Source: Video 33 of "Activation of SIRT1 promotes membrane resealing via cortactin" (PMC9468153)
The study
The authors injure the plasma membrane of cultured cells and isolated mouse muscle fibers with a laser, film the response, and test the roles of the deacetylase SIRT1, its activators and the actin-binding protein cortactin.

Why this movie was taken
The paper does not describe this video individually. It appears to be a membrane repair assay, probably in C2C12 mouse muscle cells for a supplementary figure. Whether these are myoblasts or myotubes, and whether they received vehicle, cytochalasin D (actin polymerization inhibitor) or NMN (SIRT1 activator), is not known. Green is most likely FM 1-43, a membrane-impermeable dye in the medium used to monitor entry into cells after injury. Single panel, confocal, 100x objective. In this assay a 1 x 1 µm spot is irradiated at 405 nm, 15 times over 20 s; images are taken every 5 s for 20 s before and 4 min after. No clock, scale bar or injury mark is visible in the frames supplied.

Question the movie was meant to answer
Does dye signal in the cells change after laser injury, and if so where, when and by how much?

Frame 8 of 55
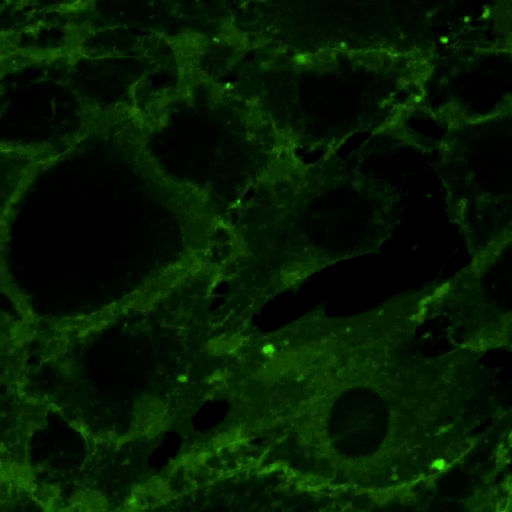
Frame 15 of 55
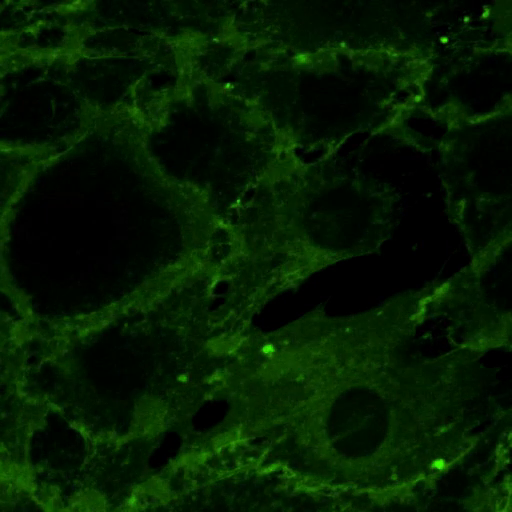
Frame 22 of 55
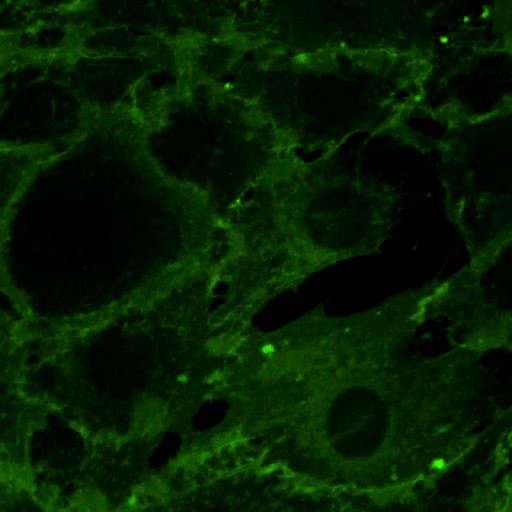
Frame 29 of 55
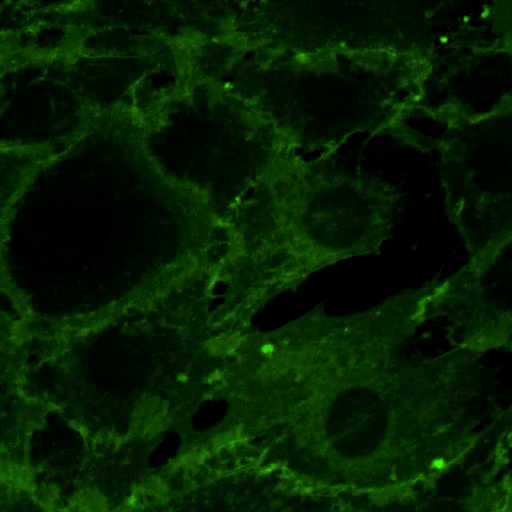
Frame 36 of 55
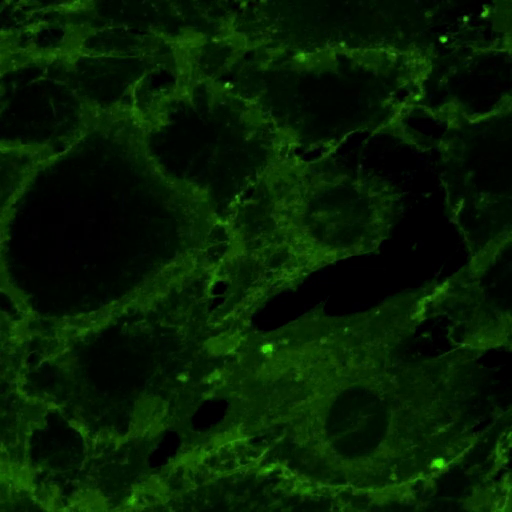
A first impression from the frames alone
Dye fills the cell as a slow wave while the entry site stays high. Seen: stain starts at the gap-facing margin in frames 6 to 8, and the margin is nearly level by about frame 11. The flank of the nucleus fills next, and the far cytoplasm keeps gaining into frames 43 to 55. From the notes, half-rise comes at about frames 7 to 10 near the wound and 35 to 40 beyond the nucleus. Established: FM dyes partition into internal membranes, and a sealed source should dim as its dye spreads. Inference: either a small leak feeds the entry site for minutes, or dye moves so slowly between membranes that the site holds its stain after closure. The usual whole-cell FM curve would mix repair speed with internal transport speed. The notes report that Video 34 shows a peak and fall instead.

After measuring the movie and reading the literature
Dye spreads slowly from a membrane wound
In one laser-wounded control muscle cell, dye stains the wounded edge within a few frames and spreads across the cell over the rest of the movie while the edge stays bright, which fits dye still entering at a falling rate but does not prove that the wound stayed open.

Untested first: no movie here has a second dye, a late dye addition or a washout, so when the wound closed cannot be established.

What is seen is solid. The wounded cell is the control (PBS) myoblast of Supplementary Figure S2b, injured at its gap-facing margin. Dye appears there at frame 6, and the nearest ring has 90% of its final gain by frame 9. The stain then moves outward: rings 30-45, 60-80 and 100-130 pixels away reach half their gain at frames 13, 21 and 31. The entry site dips slightly, then holds to the end. Site pixels are not clipped in the file, drift is under two pixels, and neighbours brighten by only about 13%.

The cause is inferred, in one cell. If a wound closes and brightness per dye molecule is constant, the total should stop rising and the site should dim. In Video 33 the total in the stained area almost triples from frame 13 to 55, at a falling rate, without site dimming. In a simulation inside the cell's outline, closure within 10 frames fits badly, and a flux decaying over about 21 frames fits best. I therefore favour entry continuing at a declining rate for one to a few minutes, at about 55%.

Several results go against certainty. Closure at 20 frames fits only modestly worse than a constantly open source, and the best model predicts slight site dimming that did not occur. In Video 34, the NMN myoblast, the site falls by a third while the total still about doubles after frame 15, so brightness may rise as dye reaches membrane-rich regions. The site stays high in 3 of the 4 other cells measured, including a resveratrol-treated one expected to reseal better, so a held site is not a proven sign of an open wound. Outward spread recurs in all four, with small departures from strict distance order in two, and Videos 1 and 2 are badly compressed.

The paper already plots whole-cell influx rising throughout in controls. In the text and figures opened it does not show the spread or the site curve. The nearest paper opened reports local entry, slow spread and the same caution about uptake kinetics for SYTOX Green; in FM 1-43 myoblast work a continuing rise is read as failed repair. What is left is a modest FM 1-43 muscle example. Dye added late, at 30, 60 and 120 seconds, would decide.

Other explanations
1. Closure within 1-2 min, then more brightness per dye molecule as dye reaches membrane-rich perinuclear regions or the focal slice (about 25%). For: late gain is reticular and perinuclear; Video 34 total rises as its site falls; closure at 20 frames is only modestly worse than an open source. Against: should dim the site; Video 33's did not. Not excluded.
2. Early closure (within about 10 frames) with slow membrane-to-membrane transport, no further entry (about 10%). For: FM dyes bind membranes (established). Against: simulated early closure fits badly; total rises almost threefold. The simulation used uniform linear diffusion; trapping of dye at the site was not modelled.
3. Local injury-induced endocytosis or membrane pile-up keeps the site bright (about 7% as main cause; could add to others). Untested. Cannot alone explain filling of the cell.
4. Drift, saturation, focus or keyframe artefact (about 3%). Against: drift about 1.6 px, no clipping in the file, neighbours +13%, filling ordered by distance. Focus was not tested separately.

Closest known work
Nearest: PMC5574961 (opened). SYTOX Green enters locally at an ultrasound-made pore, spreads through the cytosol and fills the nucleus; the authors state that fluorescence kinetics reflect diffusion and binding as well as uptake. Same: local entry, slow spread, the caveat. Differs: nucleic-acid dye, ultrasound, not a muscle repair assay.
PMC5964096 (opened): propidium iodide rises at a laser wound and spreads over the Dictyostelium cytoplasm; influx is long for large wounds.
PMC7432481 (opened): FM1-43 in laser-injured myoblasts; plateau read as repair, unabated rise as failure. Same dye and assay; no spatial analysis in the passages read.
PMC4942495 (opened): FM1-43 entry after laser in nine cell lines; no spatial analysis in the passages read.
PMC9468153 (source, opened).
Left as new: distance-resolved FM 1-43 curves, and the contrast between a held site and a dimming site, in single cells from this paper's own movies.

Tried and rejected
Arrival time scales as distance to the power 1.13, not 2, but injury timing, the cell boundary and normalisation make the exponent unreliable; no active or ballistic wave is claimed. The first diffusion fit returned no output and was replaced by a check. Diffusion coefficients depend on the source model (156 to 440 px squared per frame, 1207 for closure at 20 frames) and pixel size is uncertain, so no physical value is given. Drift and clipping in the file rejected. Video 2 as a positive control for early closure failed: its site rises to frame 45. No movie here supplies a verified early closure, so the site-dimming test lacks a proven positive control; Video 34 shows only that dimming can be detected.

